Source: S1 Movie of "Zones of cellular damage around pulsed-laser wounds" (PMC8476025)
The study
The authors wound the notum (the epithelial monolayer on the back of the thorax) of living Drosophila pupae with a single ultraviolet laser pulse (355 nm, 5 ns). They use genetically encoded fluorescent proteins to study the damage to cells and their parts around the wound.

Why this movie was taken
To follow cell borders and nuclei together for longer than the first minutes after wounding. Pupae are heterozygous for Ecadherin-GFP; pnr-Gal4, UAS-mCherry.NLS, tubP-Gal80ts. Green is Ecadherin-GFP, a junction protein that marks cell borders. Magenta is mCherry.NLS, driven by pnr-Gal4: a freely diffusible protein that concentrates in nuclei when the nuclear envelope is intact, becomes diffuse in the cell when the envelope is open (as in mitosis), and is lost if the cell lyses. Single merged panel, confocal, one wound. The printed clock runs from 0 min (immediately after wounding) to 90 min in 10 frames, so about 10 min apart if evenly spaced (interval not stated). Scale bar 50 µm. Whether frames are single slices or projections is unclear.

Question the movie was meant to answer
What happens to Ecadherin at cell borders around the wound over time, and how does this relate to the state of the cells as shown by mCherry.NLS?

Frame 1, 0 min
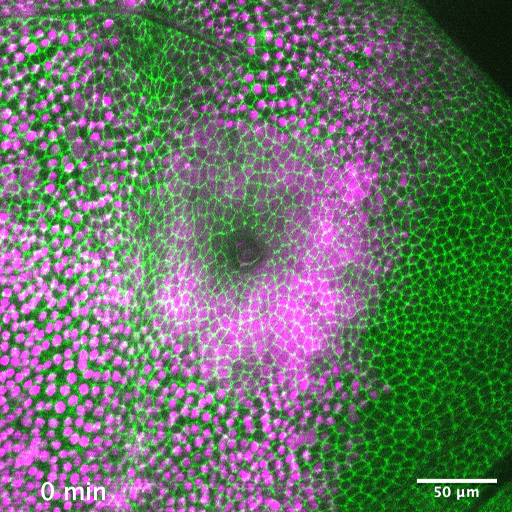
The notum is a single-layered epithelium whose cells are held together by adherens junctions. There, Ecadherin binds between neighbours and couples to actin through catenins, so Ecadherin-GFP outlines each cell. Intact nuclei import mCherry.NLS and retain it; the cells on the far flank have borders but no mCherry because they lie outside the pnr domain, so their nuclear state cannot be read. In this preparation the laser kills cells at its focus and its cavitation bubble damages others farther out (PMC9117934), and the movie asks whether junctions outlast that damage.

Immediately after wounding, damage is already graded. At the centre, roughly 25–30 µm across, the cell network is lost or obscured, leaving a dark patch with a small curved remnant, probably debris. Around it, out to about 60–80 µm depending on direction, mCherry fills cell outlines instead of forming compact nuclei as it does farther away. Nuclear envelopes there have probably been breached; mitosis would not affect so many adjoining cells at once, though a more apical focal plane could contribute. mCherry is weakest within about 30–35 µm of the centre, suggesting that some of those cells are already leaking through torn plasma membranes. Yet Ecadherin still outlines most of these cells, so many junctions initially persist where nuclear containment has failed.

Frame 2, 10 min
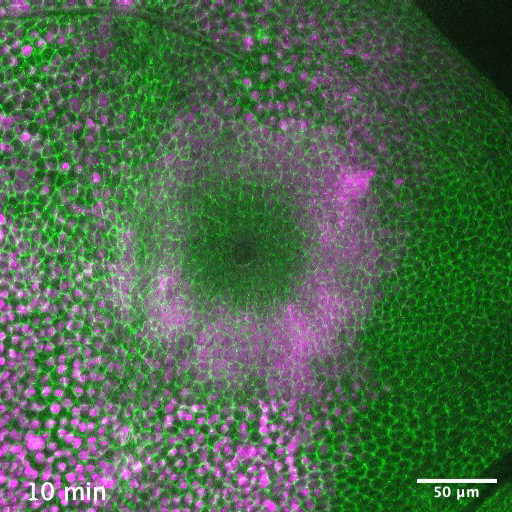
The most damaged cells have lysed: within about 40 µm of the wound centre, mCherry.NLS is now mostly or entirely gone. This supports the earlier reading that cells there were already leaking, since a freely diffusible protein escapes once the plasma membrane is torn beyond repair. The inner edge of the remaining mCherry is a gradient about 11 µm wide, more than one cell across, rather than a sharp line. The frame is blurred, but some margin cells are probably still partly full and may yet be losing their contents.

Junctions are failing here too, but later. The Ecadherin network that outlined these cells at 0 min has become haze and specks, with short border fragments surviving mainly toward the zone's edge; these already tend to point toward the centre. Dying cells probably lose the actin anchorage that holds Ecadherin clusters together, and proteolysis or endocytosis may add to this.

In the surrounding ring, cells retain mCherry, though it is dimmer and still diffuse, so recovery of nuclear containment is not evident. Their Ecadherin borders look broken and faint, but distant borders and nuclei have also blurred or dimmed, so focus probably exaggerates that loss.

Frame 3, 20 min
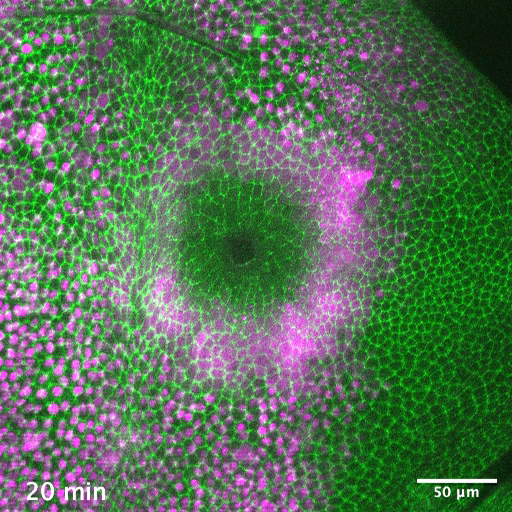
The surrounding ring cells are alive enough to hold their cytoplasm and remain joined. Their mCherry.NLS still spreads across most of each cell rather than forming the compact nuclei seen farther out, yet Ecadherin now draws nearly continuous outlines around most of them. Damage severe enough to disperse a nuclear protein evidently need not dismantle adherens junctions, provided the cell avoids lysis.

The lysed zone is still growing slightly, from a radius of about 42 to 45 µm, as cells at its rim go on losing mCherry. The rim's mCherry gradient remains about 11 µm wide, and cells farther out have moved outward by only 1–2 µm at most since wounding, so recoil alone is unlikely to explain the growth. These rim cells are probably leaking slowly instead of bursting at once.

Within the zone Ecadherin remains as specks and short strands, many pointing toward the wound centre and some joining intact borders at the margin. These are probably remnants of dead cells' junctions, perhaps aligned by tension from the living tissue; circumferential borders may have been lost first. No clear front of cells has yet advanced into the gap.

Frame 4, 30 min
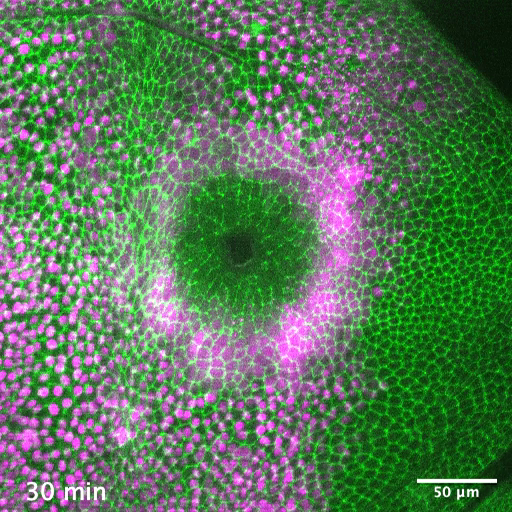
Lysis is finishing at the rim while the wound shows no closure. The mCherry-free zone reaches about 47 µm from the centre, against 45 µm at 20 min. Most of that gain lies at the lower margin, where cells have lost a further third of their mCherry relative to the ring while keeping Ecadherin outlines. Ring cells just outside have not shifted measurably, so slow leakage from rim cells explains the gain better than recoil. Leakage is uneven: just inside the flank-side margin, one patch about a cell wide still holds roughly a third of the ring's mCherry.

Ring cells still have mCherry.NLS out to their Ecadherin borders, so the movie gives no clear sign that their nuclei have regained containment. The ring's mCherry looks brighter, but so do distant nuclei, so focus probably explains much of this rather than new import or synthesis. A junction-level optical section could also exaggerate the diffuse look, because where distant nuclei are crisp their borders are hazy.

Inside, radial Ecadherin strands persist without rebuilding cell outlines, showing that junction remnants can outlast the cells' soluble contents by at least 20 minutes.

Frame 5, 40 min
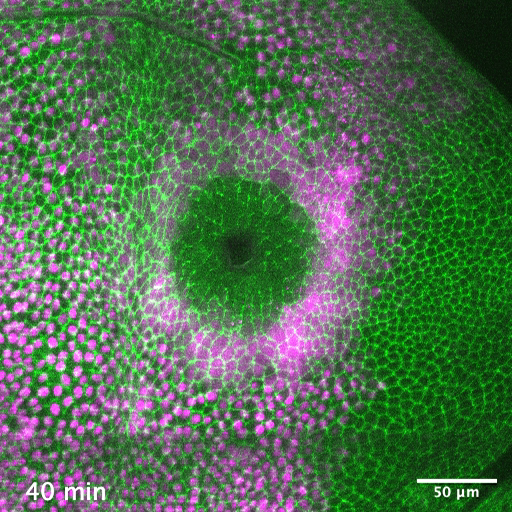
The survivors still show no net closure, but the boundary between dead and living tissue is becoming cleaner. The mCherry-free zone stays at about 47 µm in radius, so its growth has stopped, while the mCherry step at its rim narrows from about 9 to 7 µm. Distant borders are no crisper than at 30 min, so sharper focus is not an obvious explanation. Rim cells have probably either emptied or held, leaving fewer in between. The margin cells may also be tightening or organizing actomyosin there: in this tissue a myosin-marked leading edge first appears about 30 min after wounding (PMC13597085), but neither actin nor myosin is labelled here.

Inside, the dead cells' junction remnants are probably being lost: Ecadherin strands are sparser and shorter toward the centre, many reduced to specks, while a diffuse haze remains. Proteolysis or clearance by neighbouring cells or hemocytes could explain this. A few cells at the lower margin keep Ecadherin outlines with very little mCherry, so lysed cells joined to living neighbours may hold their borders longest.

Ring cells remain tightly outlined by Ecadherin and filled with mCherry. Distant nuclei have dimmed unevenly, consistent with a focus shift, so renewed nuclear containment still cannot be judged.

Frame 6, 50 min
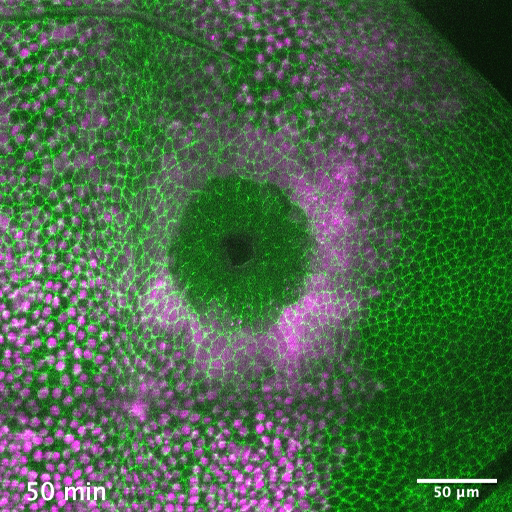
Some surviving ring cells may be fusing. In the lower ring, a border between two adjoining cells, already faint, is now gone, leaving one elongated cell of about 140 µm² where the typical ring cell covers about 50. On the upper midline side, several margin cells have likewise become one large mCherry-filled outline. Work on this tissue shows that cells near a wound fuse, losing their shared junctions mostly in the first hour (PMC13597085); weak or out-of-focus junctions remain an alternative.

The wound is still not generally closing. The mCherry-free zone is about 46 µm in radius with a rounder, sharper rim. Its margin next to the pnr domain's edge has crept in by about 2 µm, which could reflect uneven actomyosin tension.

Inside, dead cells' Ecadherin specks are about as abundant as at 40 min. Strands and partial outlines last best at the lower margin, where they still join living neighbours.

Ring cells keep diffuse mCherry.NLS within their borders. Nuclei just beyond the lower ring dimmed while more distant ones brightened; such a patchy swap fits a shifting focal plane or tissue curvature better than spreading nuclear damage.

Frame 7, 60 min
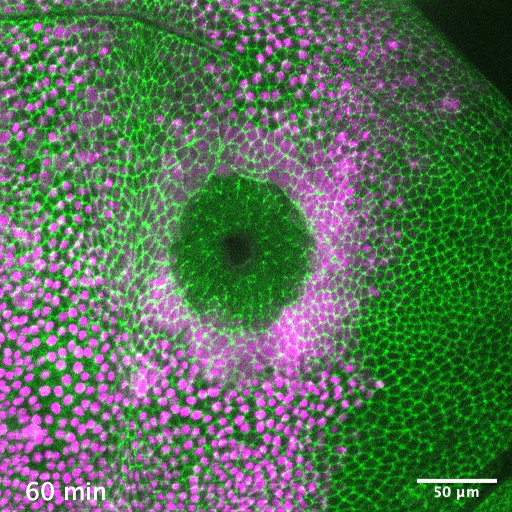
The nuclear containment defect in the ring now looks more convincing. Just beyond the lower ring, nuclei that had dimmed at 50 min are compact and bright again, confirming a focus shift rather than spreading damage. The lower ring's Ecadherin borders have blurred at the same time, as expected if the optical section there moved from junctions toward nuclei. Yet most inner ring cells still show broad mCherry.NLS instead of crisp nuclei, and the diffuse zone's outer limit lies within a few micrometres of where it was at 0 min, when nuclei were also in focus. Many envelopes probably remain leaky an hour after wounding, although tissue curvature still prevents a firm conclusion.

The mCherry-free zone remains about 46 µm in radius, but its rim is organizing. Along parts of its upper and flank-side margin, Ecadherin now forms smooth, nearly continuous lines; the flank-side line is almost as bright as ring borders and sits 1–2 µm farther in than at 50 min. Margin cells are probably aligning their junctions under tension into a leading edge, though a focus change may make it easier to see.

Inside, Ecadherin specks and short radial strands persist at roughly their 50 min abundance, so further junction loss is not evident over this interval.

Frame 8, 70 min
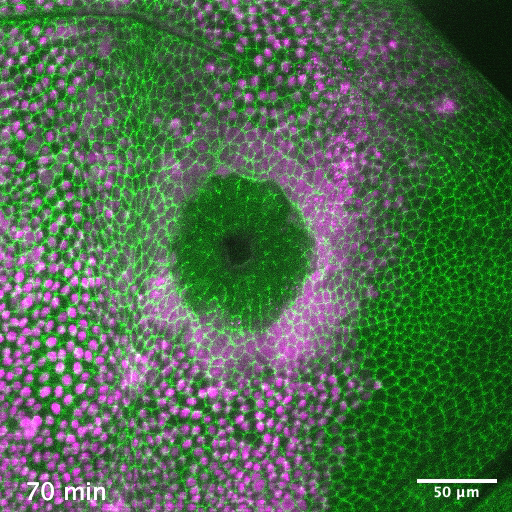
The survivors are building a margin on the flank side even though the wound as a whole is not yet closing. The Ecadherin line there is straight and continuous, matches the ring's own borders in brightness, and has moved inward by about another micrometre. This favours a tensed leading edge, perhaps with an actomyosin cable behind it, but neither actin nor myosin is labelled. Elsewhere the rim is less regular, and the short upper arc has not become smoother. The mCherry-free zone averages about 46 µm in radius.

The lower ring's Ecadherin borders, blurred at 60 min, are again continuous polygons, while nuclei beyond them look smaller and dimmer. The section there has probably returned toward the junctions, so this is not junction repair or nuclear damage. The shift strengthens the containment reading: ring cells showed diffuse mCherry.NLS near the nuclear plane at 60 min and still fill to their borders now, whereas cells just outside the ring show compact nuclei alongside partial borders. Leaky or slowly recovering envelopes remain likely, though curvature could still contribute.

Radial strands and partial outlines at the lower margin remain clear, so some dead cells' junctions stay attached to living neighbours an hour after lysis.

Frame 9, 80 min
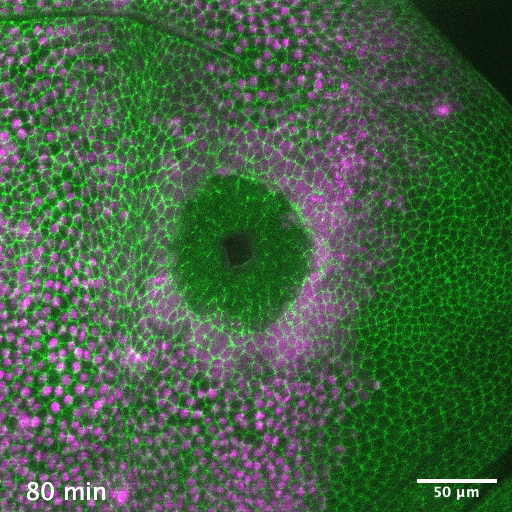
Ring cells appear to be fusing further. On the upper flank side, borders between several small ring cells have gone, leaving one rounded cell of about 210 µm², and the merged lower-ring cell now covers about 180 µm². More ring cells are oversized than at 50 min, while cells far from the wound keep their usual size, so general loss of focus is a poor explanation. Fusion near wounds is known in this tissue (PMC13597085), but without a label that mixes between cells it remains likely rather than shown.

The flank-side Ecadherin line is now brighter than ring borders and slightly farther in, while the lower margin has barely moved and no further lysis is apparent. Just inside that line, the faint mCherry patch present since about 30 min has broken into a few pieces a few micrometres wide. It is probably a dying cell's remains or debris carried by a hemocyte, since it has kept its place while the margin moved toward it.

Ring cells keep diffuse mCherry.NLS, while cells beyond them retain compact nuclei. Nuclei have dimmed over much of the tissue, so focus or bleaching, rather than new damage, is likely. Radial Ecadherin strands persist inside, so clearance remains slow.

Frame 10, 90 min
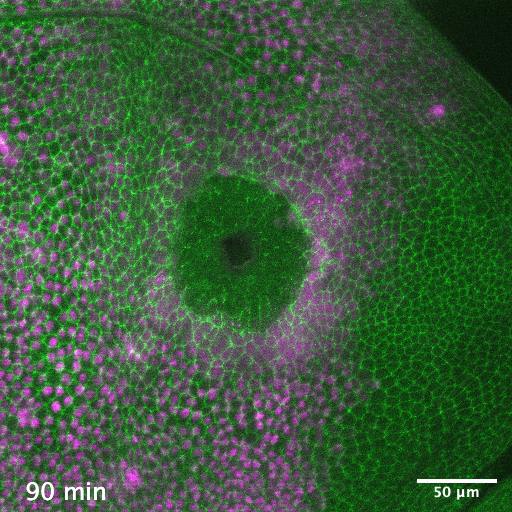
The survivors end the movie alive and joined, with closure barely begun and on one side only. The mCherry-free zone still averages about 45 µm in radius, but along the flank side the Ecadherin-lined margin has moved in about 4 µm since 40 min and is now about half again as bright as ring borders. That fits a leading edge forming there while the lower and midline-side margins stay put. The patch inside it remains in pieces, some shifted slightly inward; fragments of a dying cell or a hemocyte with debris are more likely than a protrusion.

Dead cells' Ecadherin strands are fainter, surviving best at the lower margin, but borders outside have faded in proportion, so further decay over this interval is not shown.

Most ring cells still hold diffuse mCherry.NLS within Ecadherin outlines, so clear nuclear recovery is not evident. The large, rounded ring cell on the upper flank side, probably a product of fusion, contains two mCherry spots about 2–3 µm wide. They are smaller than distant nuclei and similar spots dot nearby cells, so aggregates or lysosomes are more likely than nuclei.

Ecadherin loss thus tracks lysis and lags behind it, while nuclear leakage alone apparently leaves junctions intact.

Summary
The notum epithelium is held together by Ecadherin junctions, while intact membranes and nuclear envelopes keep mCherry.NLS in place. The laser's cavitation bubble probably damaged these in a graded way. At 0 min mCherry.NLS was diffuse out to about 60–80 µm and weakest near the centre, yet Ecadherin still outlined most of those cells. By 10 min cells within about 42 µm had lost most of their mCherry, so they had lysed, and their Ecadherin network had broken up. Rim cells went on leaking until about 30–40 min, taking the zone to about 47 µm while cells outside hardly moved; its rim then sharpened. Specks and mostly radial strands remained inside to the end. The surrounding ring kept its cytoplasm for 90 min and most of its junctions, but most ring cells still showed diffuse mCherry. From about 50 min some ring cells lost shared borders and became two to four times larger, probably by fusion. From 60 min a bright, straight Ecadherin line built up along the flank-side margin, which moved in about 4 µm between 40 and 90 min; elsewhere the wound did not close. Focus shifts explain much of the fluctuation in distant nuclei and borders.

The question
The movie answers this partly. The link between Ecadherin loss and lysis is clear. At 0 min borders persist among cells with dispersed or weak mCherry.NLS; from 10 min borders are fragmented where mCherry is gone; and from 20 to 90 min ring cells with diffuse mCherry keep Ecadherin outlines. Loss therefore follows lysis, within about 10 min for most of the network, while slowly leaking rim cells keep partial outlines and remnants last to 90 min. Nuclear leakage alone apparently does not dismantle junctions. Two changes occur among survivors: some ring borders disappear without loss of mCherry, and Ecadherin becomes enriched along the new margin. Less certain is whether ring envelopes stay open, since an apical section over curved tissue can mimic diffuse mCherry; 60–70 min favours real leakage. Slow strand loss is also confounded by focus and dimming, and the onset within the first 10 min is unresolved.

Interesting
First, the surviving Ecadherin strands in the lysed zone point mostly toward the centre from 10–20 min, whereas borders showed no such bias at 0 min. Tension on dead junctions still anchored to living neighbours could align them, or circumferential borders may fail first. The pattern is clear, the cause uncertain. Cutting strands or their anchoring margin cells and measuring recoil, with faster imaging from 0 to 20 min, would separate these.

Second, oversized ring cells appear where several smaller ones were (lower ring and upper midline side by 50 min, upper flank side by 80 min), while cells far away keep their size. Fusion is known around wounds in this tissue, mostly within the first hour (PMC13597085), and confidence here is moderate. Mosaic cytoplasmic labels that mix between neighbours, plus z-stacks, would test it.

Third, closure seems to start on the flank side alone, where the Ecadherin line rises to about 1.5 times the brightness of ring borders as it advances. Confidence in the shift is moderate to high; a contractile cable is a guess. A faint mCherry patch just inside, present since about 30 min and in pieces by 80–90 min, is probably a dying cell or hemocyte-borne debris. Labelling myosin and hemocytes separately and imaging for several more hours would test both.

